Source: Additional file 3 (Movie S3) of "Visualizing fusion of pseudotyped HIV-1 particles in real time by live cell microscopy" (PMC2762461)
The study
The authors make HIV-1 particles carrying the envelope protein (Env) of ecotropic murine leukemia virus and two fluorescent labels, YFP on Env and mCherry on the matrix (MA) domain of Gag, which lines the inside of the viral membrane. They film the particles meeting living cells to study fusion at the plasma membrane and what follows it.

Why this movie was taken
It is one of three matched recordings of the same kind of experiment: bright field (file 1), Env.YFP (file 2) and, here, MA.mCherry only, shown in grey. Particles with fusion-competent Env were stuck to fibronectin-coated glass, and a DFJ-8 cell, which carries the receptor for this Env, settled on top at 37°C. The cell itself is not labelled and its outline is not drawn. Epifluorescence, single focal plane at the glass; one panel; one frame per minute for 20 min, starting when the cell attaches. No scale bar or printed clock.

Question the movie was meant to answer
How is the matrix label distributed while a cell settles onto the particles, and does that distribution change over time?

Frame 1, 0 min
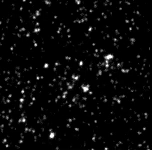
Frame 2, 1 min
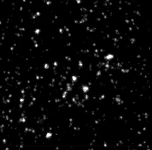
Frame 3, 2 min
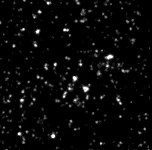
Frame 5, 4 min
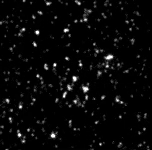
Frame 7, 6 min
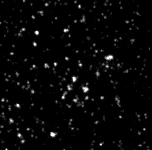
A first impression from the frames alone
Matrix signal holds up under the cell while it fades on bare glass. Frames: central and upper-left spots beneath the cell stay bright to 20 min, while many spots on the right-hand bare glass become visibly fainter. The earlier notes measured over 90% retention under the cell and about half on glass. Established: one epifluorescence exposure should bleach MA.mCherry similarly in both places. Inference: something must offset the loss under the cell. Candidates are several virions gathering into each spot, the cell pressing particles into focus, focus tilt, display processing, or brighter mCherry once the shell meets cytoplasm or loosens. If so, the 90% figure is a net value and could hide real matrix loss after fusion.

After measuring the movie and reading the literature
Virus particles shuffle under cell; glass dims slightly
In one film, red-labelled virus particles on bare glass mostly stay put and dim by about a fifth, while beneath the cell the total red signal holds roughly steady as some spots vanish and others brighten, so steady total brightness does not mean that each particle is preserved.

The decisive controls are missing: there is no cell-free field, no raw data and no second film comparing matrix label on and off a cell. What follows is one cell.

The reader's contrast exists but is smaller than stated. Using the paired bright-field and Env.YFP films to place the cell, total mCherry ends at 0.86 of its start on glass and 1.05 under the cell; their ratio, 1.22, has an interval of 1.01-1.50. Central spots keep a median of 1.00 against 0.80 on glass (p=0.02), which weakens to p=0.07 without saturated spots. Glass dims by 14-25%, not half. It partly recovers, as does image sharpness, while YFP at glass spots rises. Focus or display changes must therefore contribute.

Across the whole cell, median spot retention does not differ from glass (p=0.25-0.87, six settings). The spread does. Under the cell 41 of 120 starting positions nearly vanish and 31 brighten; on glass 5 and 1 of 42. Sustained upward steps occur at 29 of 150 cell sites and 2 of 50 glass sites; downward steps at 41 and 4. Following only surviving spots exaggerates retention: 1.23 versus 0.85.

The best reading is that spots turn over beneath the cell because particles move, leave focus or arrive. Gathering of several particles is plausible: spot number falls 144 to 116 without loss of total, and surviving spots widen, opposite to being pressed into focus. But three measurements speak against local gathering or fail to support it. Neighbourhoods are not depleted, signal does not concentrate overall, and upward steps coincide with nearby losses only marginally, p=0.10, 0.04 and 0.68 at three radii. Turnover is seen; its cause and any merging are inferred. Brightening after fusion is neither shown nor excluded, because membrane YFP hides Env loss at single spots.

The source paper reports that matrix puncta are largely retained, and that movement prevented following 13 of 28 fusion events; its tracks show motion under cells. Figure 4E gives count ratios rather than mCherry brightness on and off the cell. Of papers opened, it is the nearest; PMC3739801 concerns a released content marker.

What remains is a caution: in this film, steady total signal is a net of gains and losses and does not measure matrix retention per particle. The authors' single-particle tracking already addresses that, so interest is low.

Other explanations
1. Focus/display changes alone, ~17%. For: glass partly recovers; sharpness dips; Env.YFP at glass spots rises to 1.48 while mCherry falls; the totals interval nearly includes 1. Against: at restored sharpness cell/glass is still ~1.2, and a common scale cannot make neighbouring cell spots vanish and brighten. Local focus change under a moving cell is not excluded.
2. Protection from bleaching, or brighter mCherry after fusion, ~7% together. For: central-cell median 1.00 versus 0.80 on glass; clean isolated spots 1.09 (n=6) versus 0.86 (n=7), too few. Against: steps, losses and widening. Env loss cannot be scored per spot under the YFP haze.
3. Cell presses particles into focus, ~4%. Predicts narrower spots; they widen.
4. Focus tilt, ~3%. No trend on glass with x (rho 0.04), y (0.08) or distance from the cell edge (-0.19), n=35, low power.
5. Red haze lifting spots above the black floor, ~4%. Haze is similar at frame 20 (0.38 cell, 0.32 glass), but clipping hides low levels.

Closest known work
PMC2762461 (opened; source, and nearest): retained MA puncta and moving particles under cells. Left as new: only the spot-by-spot count on and off one cell.
PMC3739801 (opened, passages only): release of a free Gag-derived GFP on HIV-1 fusion; a content marker, not MA-linked mCherry, and no on/off-cell comparison.
Abstract or opening only: PMC2518865 (HPV particles carried along cell protrusions; same kind of transport, different virus, not glass-bound), PMC4785137 (filopodia and viruses, review), PMC2585069 (cell traction acting on fibronectin; no virus).

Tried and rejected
Half-loss on glass: not found. My first claim that unselected medians reverse (0.68 versus 0.80): withdrawn, p=0.87. Focus tilt: no gradient. Pressing into focus: spots widen. Depletion rings and overall concentration: absent. Merger timing: borderline at one of three radii. Clean singles: too few. Frame-to-frame correlation (0.12 glass, 0.09 cell): too weak to identify display scaling. Files 5 and 6 as bleaching controls: noisy, no cell mask.

